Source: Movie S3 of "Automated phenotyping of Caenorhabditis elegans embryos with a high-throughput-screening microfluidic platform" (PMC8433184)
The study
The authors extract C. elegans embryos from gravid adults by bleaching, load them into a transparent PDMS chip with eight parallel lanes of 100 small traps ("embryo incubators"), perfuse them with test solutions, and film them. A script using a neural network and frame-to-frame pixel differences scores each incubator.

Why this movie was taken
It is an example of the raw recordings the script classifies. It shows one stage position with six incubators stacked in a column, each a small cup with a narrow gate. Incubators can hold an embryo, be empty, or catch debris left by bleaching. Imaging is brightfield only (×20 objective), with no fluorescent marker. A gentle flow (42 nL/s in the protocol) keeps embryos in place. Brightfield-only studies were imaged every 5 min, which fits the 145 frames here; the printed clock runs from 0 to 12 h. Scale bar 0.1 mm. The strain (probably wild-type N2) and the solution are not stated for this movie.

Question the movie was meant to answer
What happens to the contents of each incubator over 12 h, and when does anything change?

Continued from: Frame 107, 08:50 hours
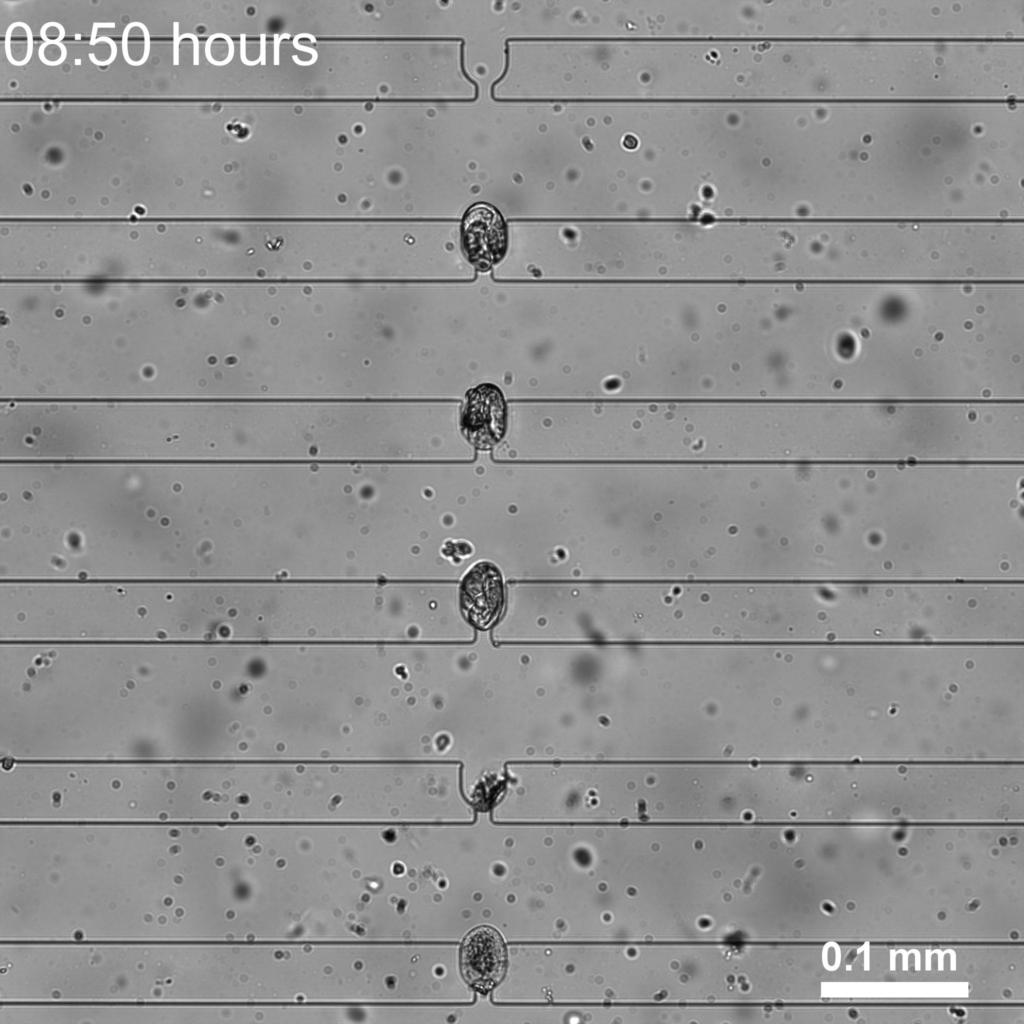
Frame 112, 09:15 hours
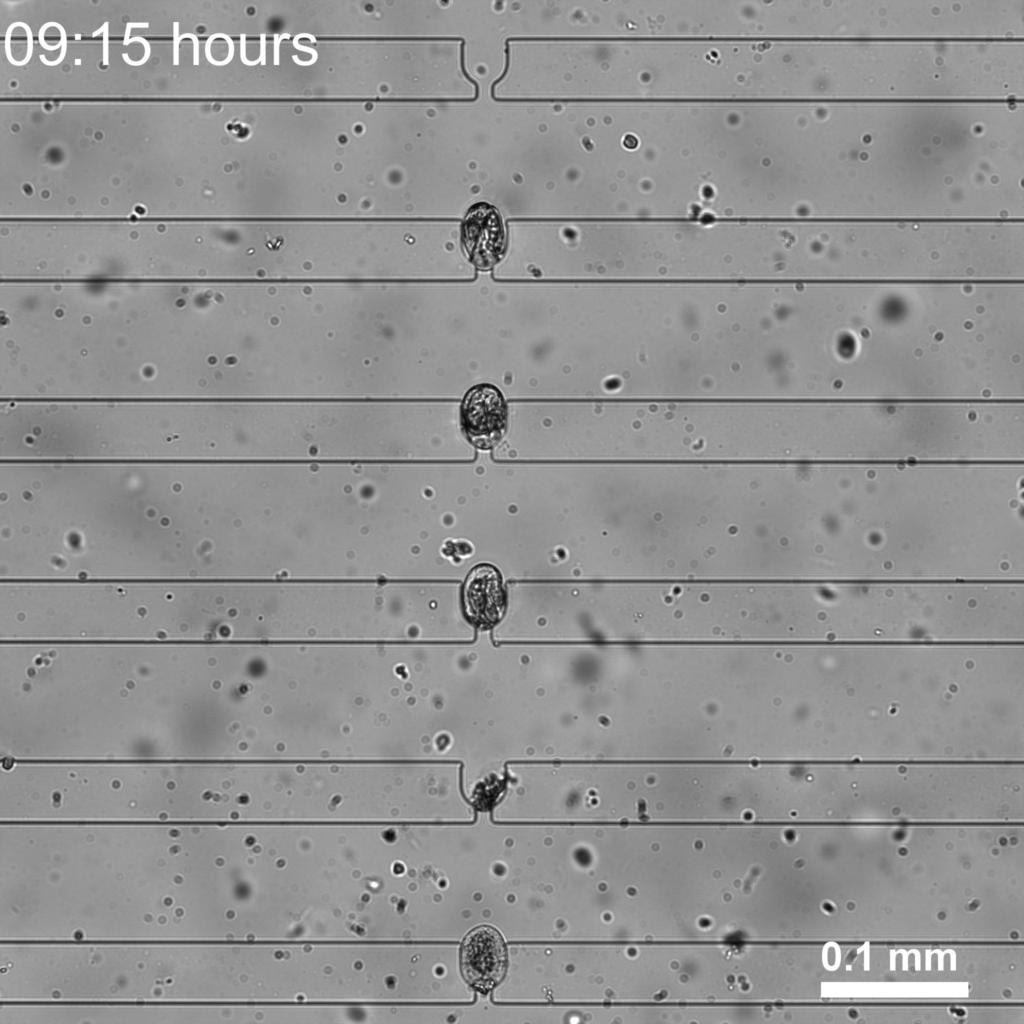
The second and fourth embryos are probably late, threefold-like worms, still coiling by muscle contraction and not yet hatching. In the second, oblique boundaries at 08:55 give way to a rounded lobe bulging at the mouth end at 09:10, then to two long segments separated by a lengthwise gap at 09:15, its oval outline restored. In other *C. elegans* work, hatching follows the first twitch by 4.5 to 6.5 h, depending on conditions (PMC9448323). The second began sustained rearrangement at about 04:25 and the fourth between 03:40 and 04:00, so both have entered that window.

The fourth repacks too, and a clear margin opens beside its body from 09:05, best explained as fluid space as in the second.

The third loses its flank notch by 09:00, then shifts its dark granular body toward the mouth end by 09:05 and again at 09:15, leaving a paler region at the gate. It is clearly as active as the others, though probably younger.

The bottom body and the remnant remain static.

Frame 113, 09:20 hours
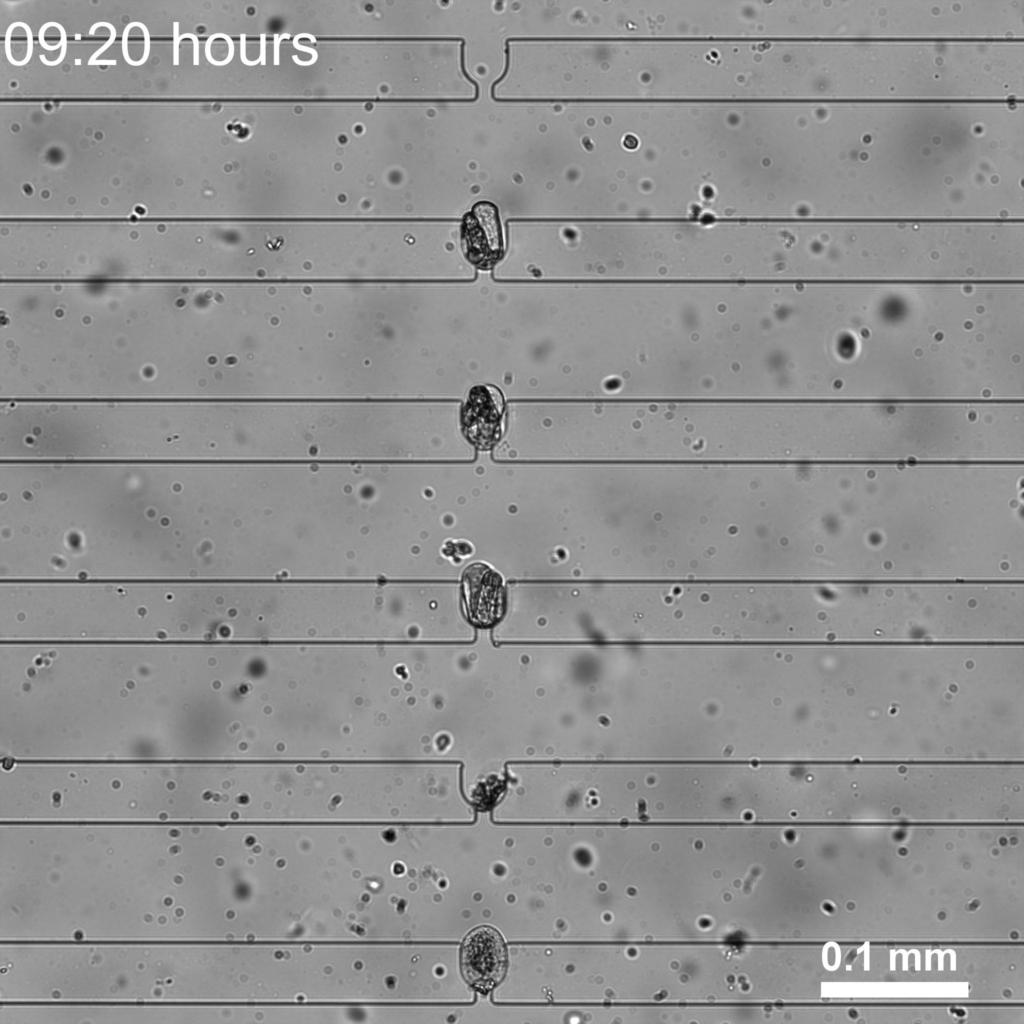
The second embryo's muscles have swung it into a posture that shows its body regions unusually clearly. A broad, blunt-ended segment with fine, pale texture now presses out at the mouth end, beside a dark, coarsely granular length along the opposite flank. Its sharp edges and faint internal texture identify it as body rather than fluid, probably the yolk-poor head beside yolk-rich gut, though no pharynx is resolved. So the smooth regions seen earlier probably included both head and fluid. The shell seems to yield to the push, but no body part is free, so this is not hatching.

The fourth embryo also bulges slightly at the mouth end, with a broad pale segment lying along narrower, darker ones, as in a long body folded lengthwise. The third has pulled its granular body to one flank, opening a clear crescent beneath a thin, intact shell, most likely fluid.

The bottom embryo stays static, and the remnant barely shifts.

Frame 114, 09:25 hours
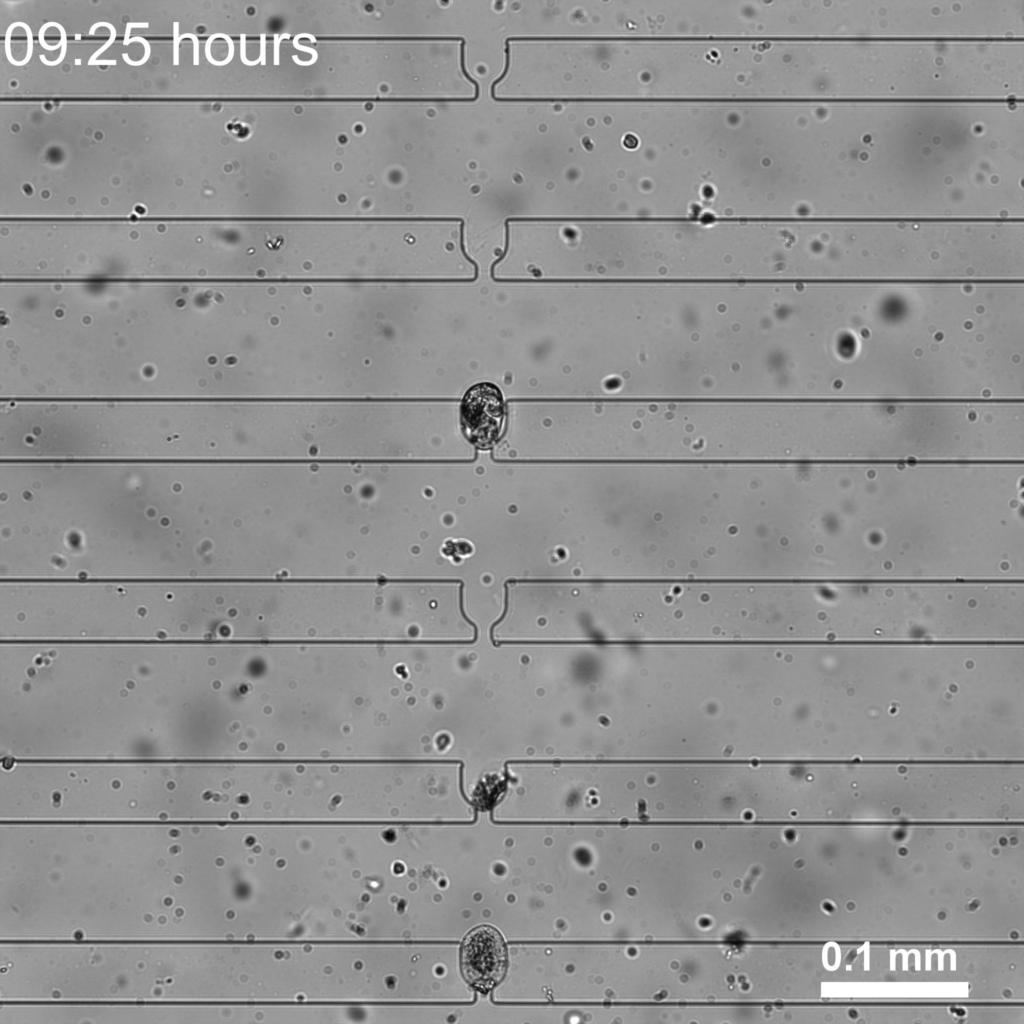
The second and fourth embryos have probably hatched. Each was an active, tightly folded worm at 09:20, and five minutes later both cups hold no worm and no obvious shell. In other *C. elegans* work, enzymes soften the eggshell before the larva breaks out. Outward pushing alone does not mark that moment, since both shells had bulged and recovered for hours. A freed L1 could bend through the gate, which is only about 10 µm wide, or leave with the flow, as the free larva seen at 08:05 left the top cup within five minutes. The emptied, flexible shell may have followed. A few faint streaks in the second cup could be shell fragments.

Neither rupture nor exit was caught, and two losses in one interval could suggest dislodgement, but the third embryo, the bottom body and the loose remnant stayed put, which argues against a general flush. The timing also fits hatching: the second came out about 5 h after sustained movement began and the fourth about 5.5 h after, within the 4.5 to 6.5 h reported elsewhere (PMC9448323).

The third embryo closes much of its clear crescent and folds around a curved cleft, still enclosed. The bottom body stays static.

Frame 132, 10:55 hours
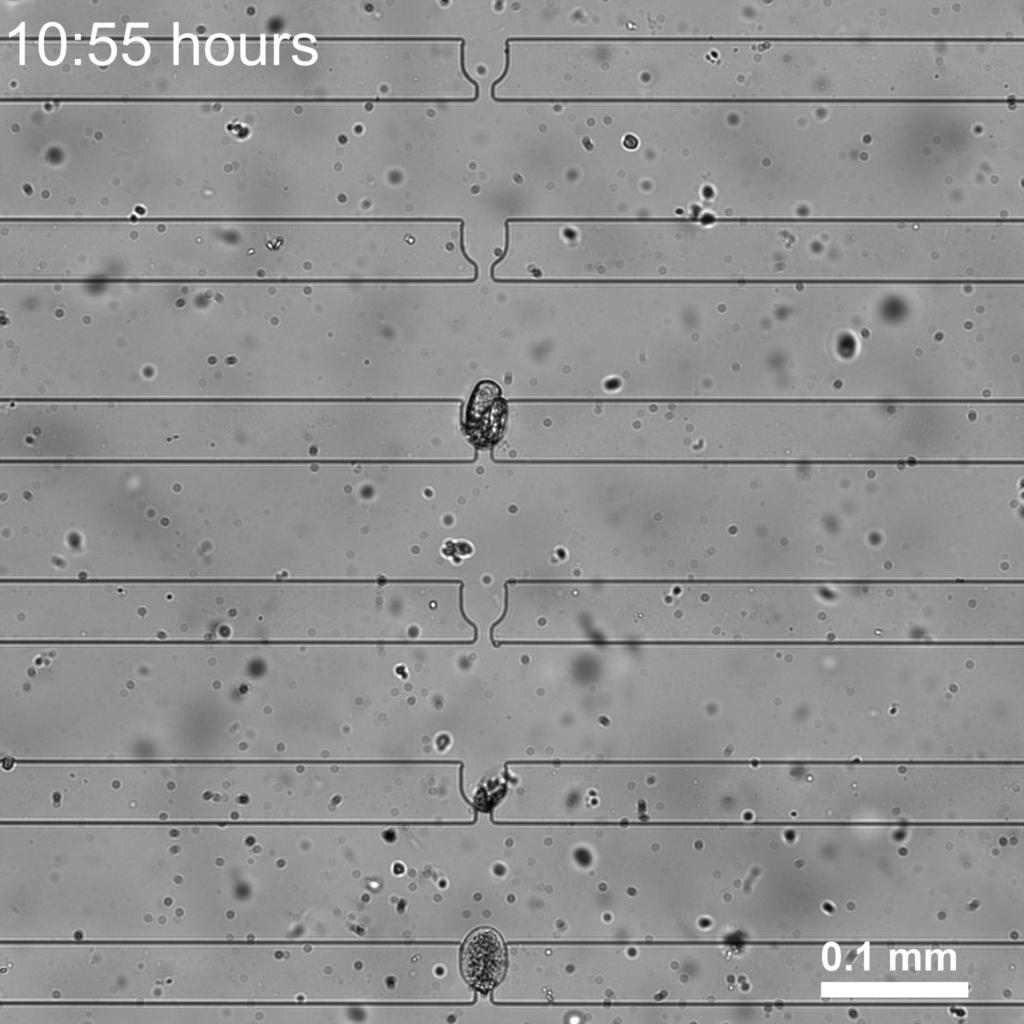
The third embryo is probably now a late, elongated worm still coiling by muscle contraction, with longer body lengths packed into its shell. A dark lobe presses the flexible shell outward at the mouth end by 09:30, the body is a compact granular tangle by 10:15, and the bulge returns from 10:20. At 10:40 clear gaps, probably fluid, flank the central segment. By 10:55 the lobe is broad, pale and finely textured beside darker, granular body, much like the second embryo just before it disappeared. It may be the yolk-poor head, though no pharynx is resolved. No body part is free here, so it remains enclosed.

The bottom body breaks its long stillness. Its granule pattern, frozen since 00:20, is abruptly redistributed between 10:15 and 10:20, with the compact dark core spread into a looser, longer mass. It shifts a little more by 10:30, then holds still again, while its shell and refractile plug stay in place. A developing worm would keep changing, so a passive slump or turn of dead contents is the likelier cause.

The second and fourth cups stay empty, as expected if the larvae left with the flow. The faint streaks in the second are almost gone by 09:30, as loose shell fragments would be. The shell-less remnant barely repacks.

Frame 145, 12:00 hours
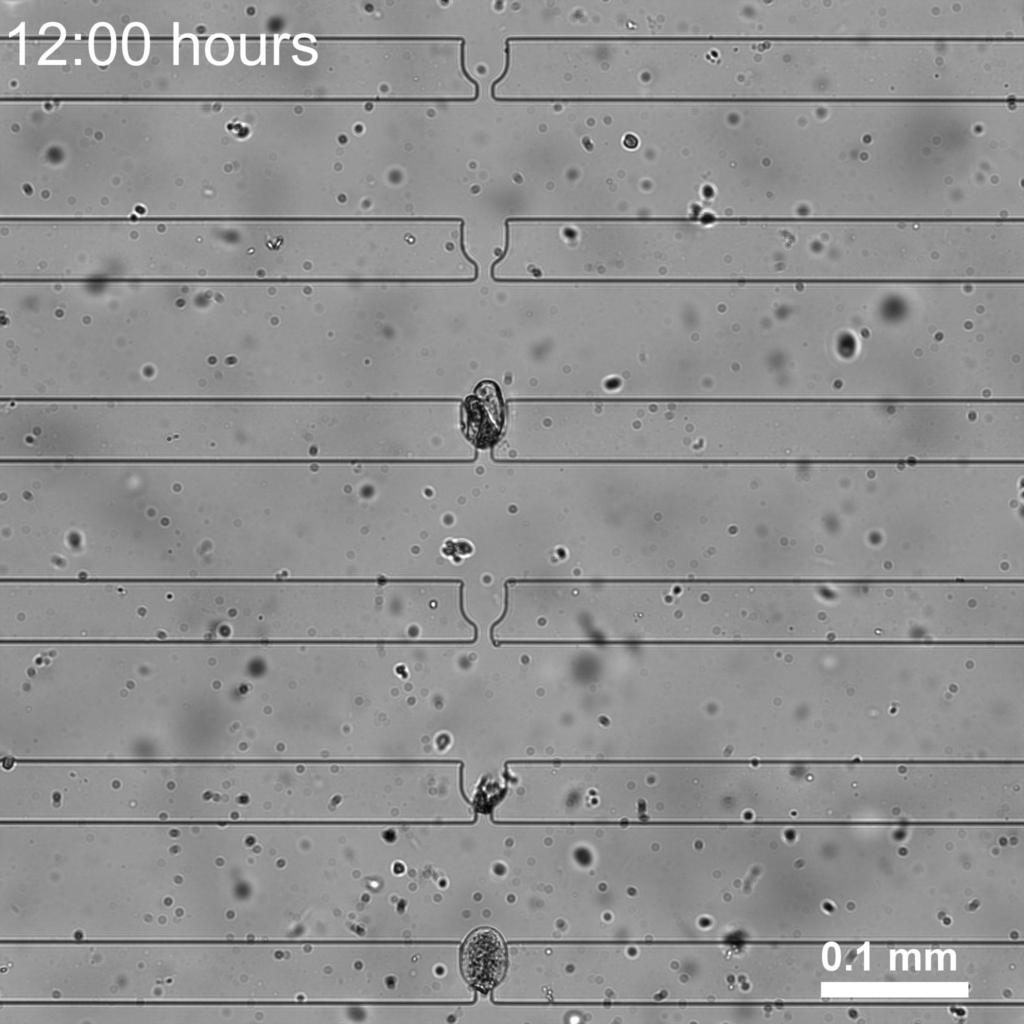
The third embryo is still a coiled, muscle-driven worm in its shell when the recording ends. A dark, rounded lobe bulges at the mouth end at 11:05, long curved segments refill the oval by 11:15, and another dark lobe pushes out at 11:30. Bright clefts then branch between body lengths at 11:40 and 11:50. By 12:00 a blunt, pale segment again presses the shell outward beside dark, granular body, but no part is free. The 10:55 posture also passed without hatching, so that resemblance to the second embryo was a weak predictor. The second and fourth embryos disappeared about five to five and three-quarter hours after their sustained movement began. At that pace the third, moving since about 07:15, would hatch between roughly 12:15 and 13:00, so remaining enclosed fits younger age rather than failure.

The bottom body stays still after its single rearrangement near 10:20 and has made no visible worm in 12 h. It is probably arrested or dead, though brightfield cannot show why. The shell-less remnant only repacks slightly, and the emptied cups stay empty.

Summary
A *C. elegans* embryo builds a worm from maternal yolk inside its eggshell. Epidermal actomyosin begins squeezing the body longer, then muscle contraction helps complete elongation (known from other work). Here, three living embryos start as compact, granular bodies whose yolk pattern changes in every frame. The fourth probably enters morphogenesis first, with a flank cleft from about 02:25, then the second with a dent by 03:00, and the third with a cap and notch between about 04:50 and 05:50. Sustained rapid repacking, as twitching muscles would cause, begins at about 03:40–04:00, 04:25 and 07:15 respectively. Narrower folds and clear, probably fluid-filled gaps follow, consistent with late, coiling worms. The second and fourth disappear between 09:20 and 09:25, probably by hatching and leaving with the flow. The third is still enclosed and pressing its shell outward at 12:00, probably because it was fertilized later. The bottom body has a shell, but its granules are frozen from 00:20 apart from one abrupt rearrangement near 10:20, so it is probably arrested or dead. Non-living remnants move only passively.

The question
The movie answers the question partly. It clearly separates the fates: the top cup loses its remnant by 00:05 and is empty afterwards, except for a free larva lodged there at 08:05; the fifth holds shifting debris throughout; the second and fourth embryos become active worms and are gone at 09:25; the third becomes active but remains enclosed; the bottom one does not develop. The frames at 00:00, 04:35, 07:35, 08:05, 08:50 and 12:00 show these outcomes, and 09:20 to 09:25 brackets the disappearances. Five-minute sampling leaves the onset of twitching approximate and misses shell rupture and exit, so hatching is inferred. Its timing fits, since hatching elsewhere follows the first twitch by 4.5 to 6.5 h (PMC9448323). Brightfield cannot prove that the bottom body is dead, and recording ends before the third's fate is known.

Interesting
First, the second and fourth embryos vanish in the same interval. This could be coincidental hatching of similarly aged siblings, or a flow disturbance that released softened shells. I favour hatching with moderate confidence, since the other contents stayed put and a free larva at 08:05 left its cup within five minutes. Filming every few seconds and collecting the outflow would test it.

Second, the shells are deformable long before hatching. The flow presses the second embryo's end into its gate, the embryo pulls it out between 04:30 and 04:35 as movement begins, and lobes bulge the shells reversibly from 05:15. Bleach is known to degrade the chitin layer (PMC7196560), so the preparation may be the cause. Confidence is high for the deformation, moderate for the cause. Comparing bleached with dissected embryos, and paralysed *unc-54* or *pat* mutants, would separate shell softness from muscle force.

Third, the bottom body is motionless for ten hours, then rearranges within five minutes near 10:20 and stops again. A passive slump or turn of dead contents is likely, perhaps after a barrier failed. Confidence is low. A membrane-impermeant dye added to the flow would show whether its permeability barrier was lost, and when.

